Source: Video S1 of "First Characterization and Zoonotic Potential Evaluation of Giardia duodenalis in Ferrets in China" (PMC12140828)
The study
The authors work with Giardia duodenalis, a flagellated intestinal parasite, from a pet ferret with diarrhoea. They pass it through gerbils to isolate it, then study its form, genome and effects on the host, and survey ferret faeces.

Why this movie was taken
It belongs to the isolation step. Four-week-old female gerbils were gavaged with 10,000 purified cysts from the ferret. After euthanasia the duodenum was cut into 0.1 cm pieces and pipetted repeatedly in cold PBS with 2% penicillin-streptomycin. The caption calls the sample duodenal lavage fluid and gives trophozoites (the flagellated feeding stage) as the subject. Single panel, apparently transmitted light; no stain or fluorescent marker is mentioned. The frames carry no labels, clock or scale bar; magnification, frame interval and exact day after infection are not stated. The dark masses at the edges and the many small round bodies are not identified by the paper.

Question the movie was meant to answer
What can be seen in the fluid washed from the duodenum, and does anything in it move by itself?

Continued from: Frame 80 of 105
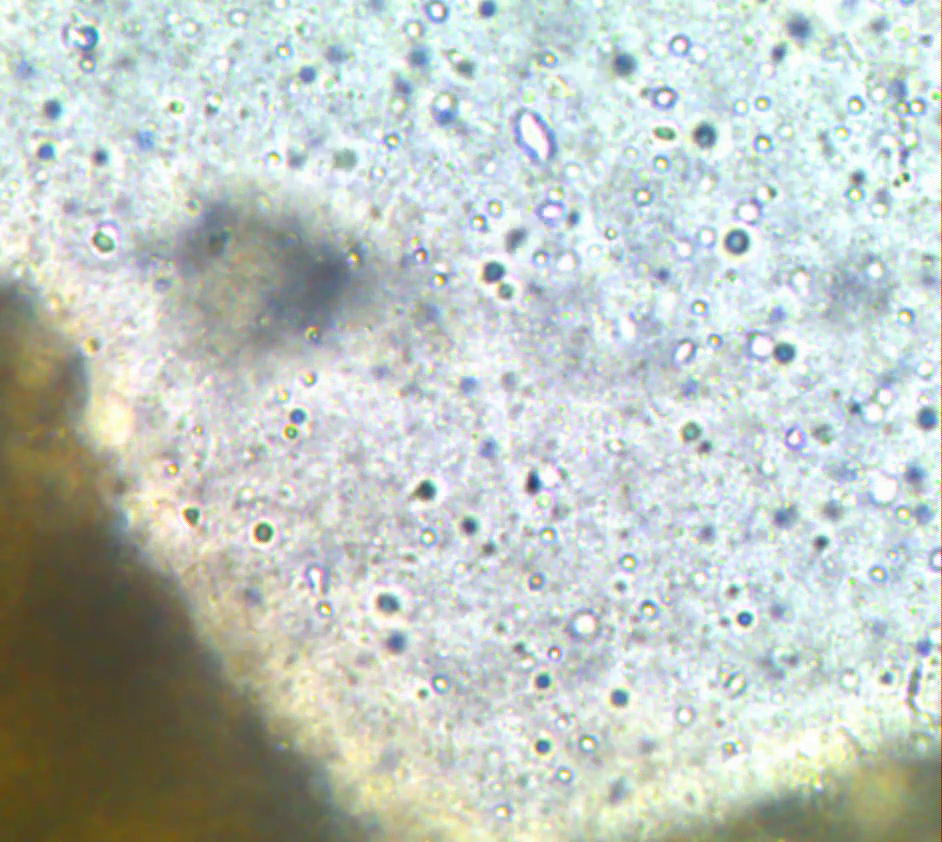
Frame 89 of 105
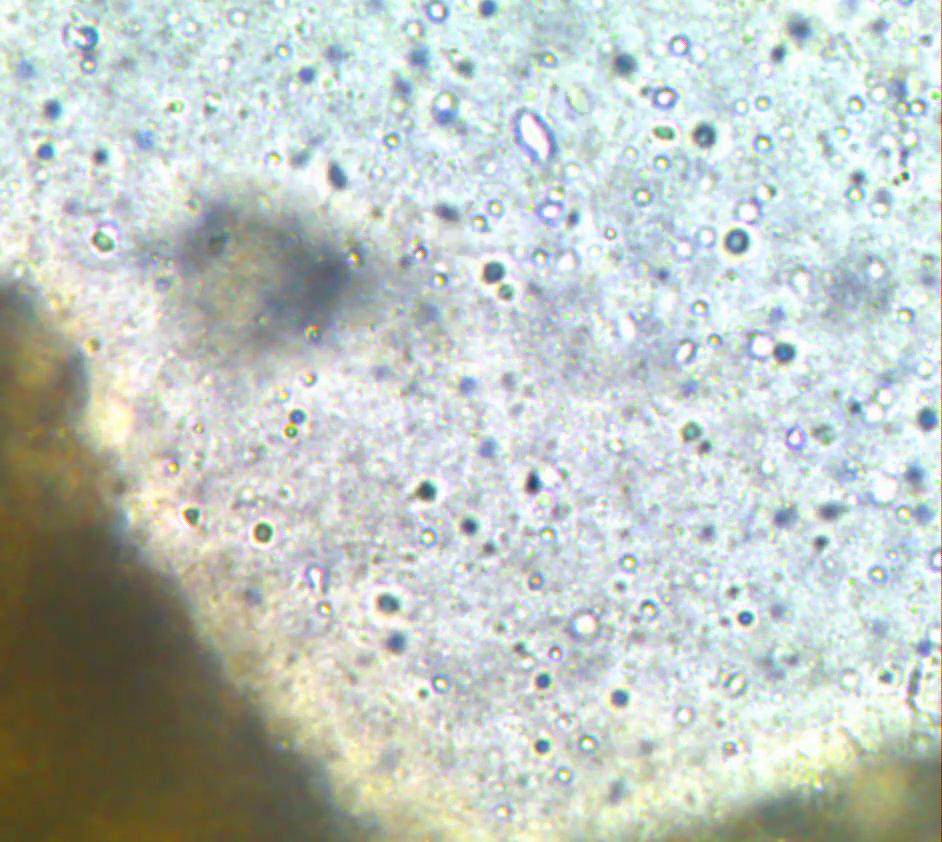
The third body now makes the most directed run, showing that its flagella can carry it through the fluid as well as turn it. It first pales and compacts, creeping up to the motionless pair of round bodies. It then passes them as an elongated, dark cell in a quick move toward the cloud, before curving away on a slower path. Overall it covers roughly three body lengths, while the pair stays put, so the turn was not carried by flow.

The swimmer above the large oval turns from its pale triangle to a compact crescent, brightens into a rounded body, thins, then shows a broad, pale oval face beyond the oval's upper end. It loops back the way it had come, about one body length, without settling.

The cell at the cloud's edge goes from a pale face to a dark bean and back almost in place, then late on turns narrow and dark and moves about half a body length toward the cloud. Disc and flagella remain unresolved.

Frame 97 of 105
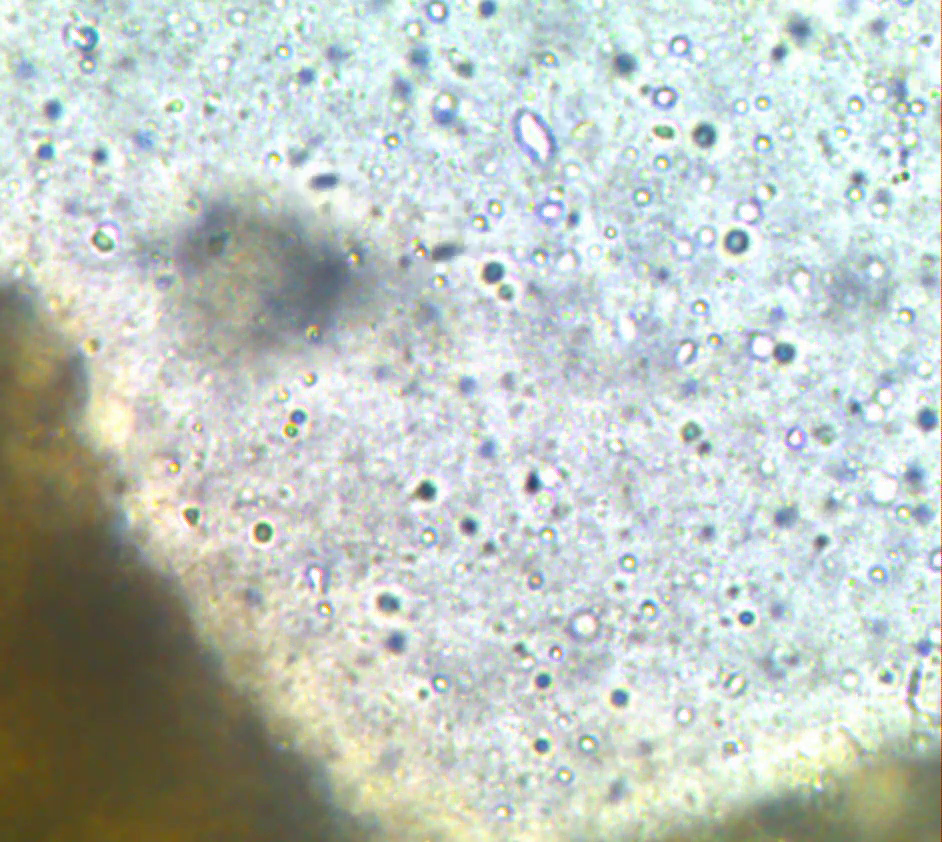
The third body first compacts to a small dark spot almost in place, then lengthens, swings its axis and moves a little over one body length into the gap between the cloud and a motionless pair of round bodies. By the end it lies nearly crosswise to its path, so it slips partly broadside. This fits the rolling, falling-leaf swimming known for *Giardia* trophozoites, though another flagellate could do the same.

The swimmer beside the large oval first shows a broad, pale face drawn out to a point at one end, the teardrop outline expected of a trophozoite lying face-on. It then rolls to a spindle and a bright crescent near the oval's flank and ends as a small, faint sliver. It shifts about one body length without settling, so there is no sign of attachment.

The cell at the cloud's edge changes lean, compacts and ends as a bar lying along the edge. It approaches the cloud and backs off, so its earlier inward move did not continue. Flagella and disc remain unresolved.

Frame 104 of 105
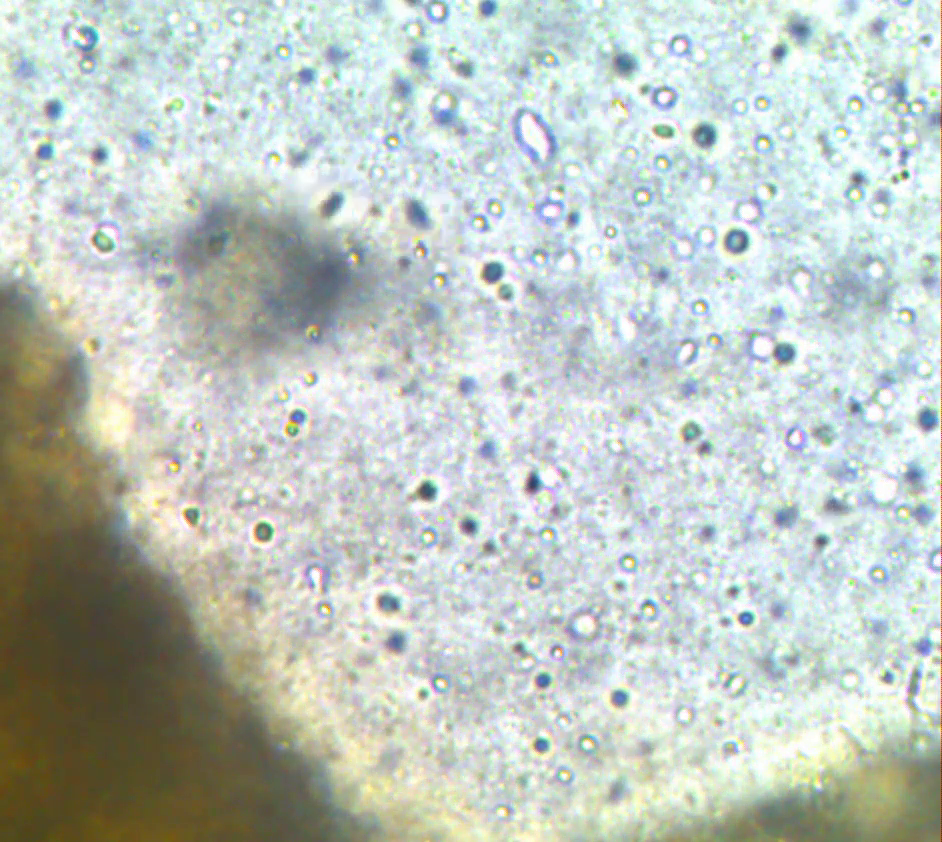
All three tracked cells are still swimming as the movie nears its end, with no sign of slowing or settling. The third body compacts, passes over or under a small round neighbour that stays put, then lengthens along a new axis and turns from approaching the cloud to moving alongside it, about one and a half body lengths overall. Its dark shape there makes the turn look like steering by uneven flagellar thrust, perhaps influenced by the cloud.

The cell at the cloud's edge pivots from lying along the edge to upright, pales, then darkens and moves less than one body length inward, reversing its last retreat. The swimmer beside the large oval broadens into a pale face, narrows to a spindle as it leaves the oval's flank, and ends more than one body length out in the fluid as a small bright wedge. At the borders of the field two more dark bodies move in, new arrivals or cells that had left.

The lavage therefore contains live, self-propelled flat cells. Their rolling and tapered outlines fit *Giardia* trophozoites, but without resolved discs, nuclei or flagella, movement alone cannot confirm the species.

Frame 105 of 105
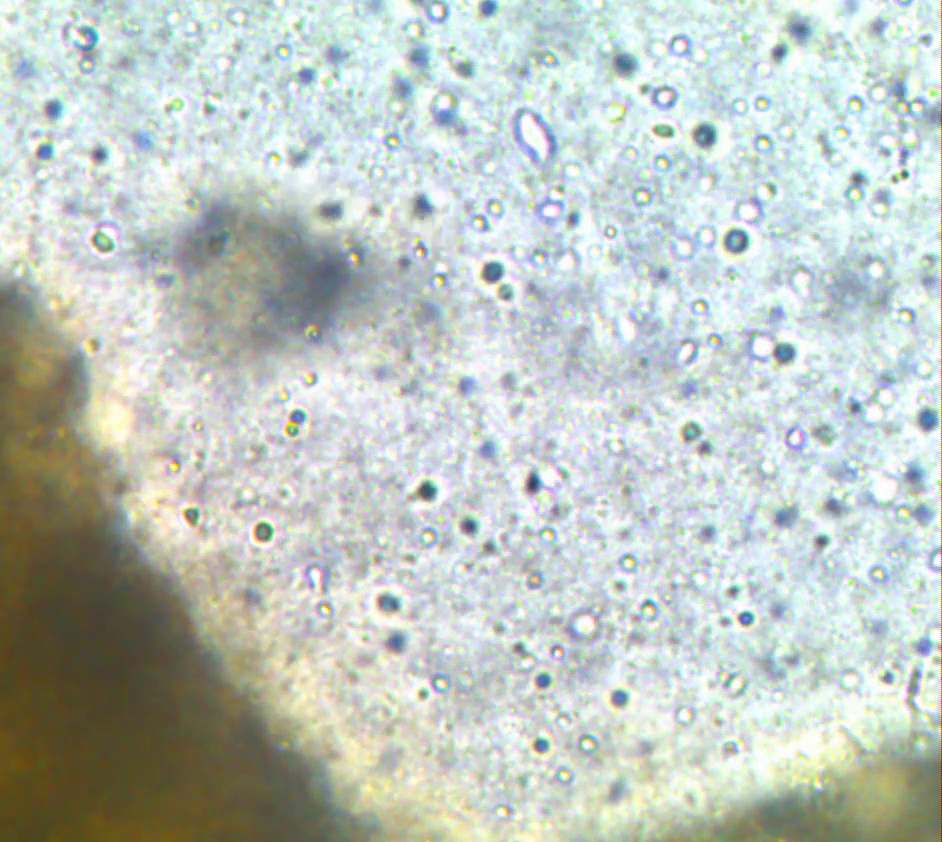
All three tracked cells reorient within this single frame step, so their flagella are probably still beating as the movie ends. The cell at the cloud's edge swings from an oblique lean to lying nearly flat, with its centre barely moving, so the thrust is mainly turning it. The third body shortens from an oblong into a compact, angular form and shifts less than a body length, as a flat cell would if it tipped toward or away from the viewer. The swimmer that left the large oval's flank, now a small bright wedge out in the fluid, opens into a rounded crescent almost in place.

The neighbouring bodies, the large oval and the cloud hold still, so flow or stage movement does not explain these turns. Rolling with little travel remains consistent with unattached *Giardia* trophozoites, although their flagella and ventral discs are never resolved.

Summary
*Giardia* trophozoites live by alternating between flagellar swimming and gripping the gut wall with a ventral disc. Washed into cold PBS, the probable trophozoites here show only the swimming half. Times are frame numbers, since the movie has no clock. By frame 7 at least four cells move on their own, and by frame 19 five do. The three followed longest roll between a broad face and a thin edge, as flat cells do. The sliver-shaped cell swims to the large oval by frame 19, and it and the blurred third body then linger there; a swimmer crosses the oval around frames 50–54 and 60–66 and lies in open fluid by frame 72. A fourth swimmer visits at the border (frames 5–37), and a fifth crosses far beyond the oval until about frame 68. The third body moves away from about frame 79, makes the longest directed run by frame 89, and turns along the cloud by frame 104. The cell at the cloud's edge mostly pivots, with short glides such as that by frame 67. A blurred body deep in the fluid rocks in place throughout. The three main cells still reorient at frame 105. Their identities are most uncertain near frame 59.

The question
The movie clearly answers whether anything moves by itself: at least five cells swim, and a sixth body rocks in place. They take separate directions while nearly all their neighbours stay put, and turning continues to the end. Frames 7, 19, 67, 89 and 104 show this best. It answers what is in the fluid only partly. The sample holds a few flat, self-propelled cells, many small non-swimming bodies, one large immobile oval and opaque masses, probably gut fragments. Pear-shaped or teardrop outlines at frames 12–13, 19, 33, 67 and 90–92, with repeated rolling, fit *Giardia* trophozoites, as does the infection history. Flagella, nuclei and discs are never resolved, so the movie alone cannot exclude another gut flagellate of the gerbil.

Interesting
First, rolling and travel are mixed without a fixed order: in the cell at the cloud's edge, large turns do not reliably come before large steps. Uneven flagellar thrust, perhaps worsened by chilling, could spend effort on turning. Confidence in the pattern is moderate, in the cause low. High-speed phase-contrast tracking at 4 °C and 37 °C would test it. The apparent dash at frame 72 coincides with a redraw of the whole image, so it says nothing safe about speed.

Second, swimmers linger beside the oval and the cloud without attaching, and one body rocks about one spot, returning roughly every 25 frames and straying less than half a body length. On cultured epithelium, trophozoites also circle locally and pause, with flagella still beating during pauses (PMC8805028), so curved swimming may explain the lingering without attraction; a chemical cue, or a snag for the rocking body, remains possible. Cold and oxygen, both known to release trophozoites (PMC3150270), may explain why none is seen to grip. Confidence is low, with so few cells. Tracking many cells around inert beads and gut fragments, with a clean, warm glass surface to check attachment, would separate these.

Third, the swimmers offer an internal ruler: the oval is about twice their length. If they are trophozoites (12–15 µm for this species, PMC5861651), it is too large for a *Giardia* cyst (8–12 µm long), while many round bodies would be near blood-cell or yeast size. Confidence is moderate. A calibrated scale, cyst-wall antibody, and nuclear and lipid stains would identify them.

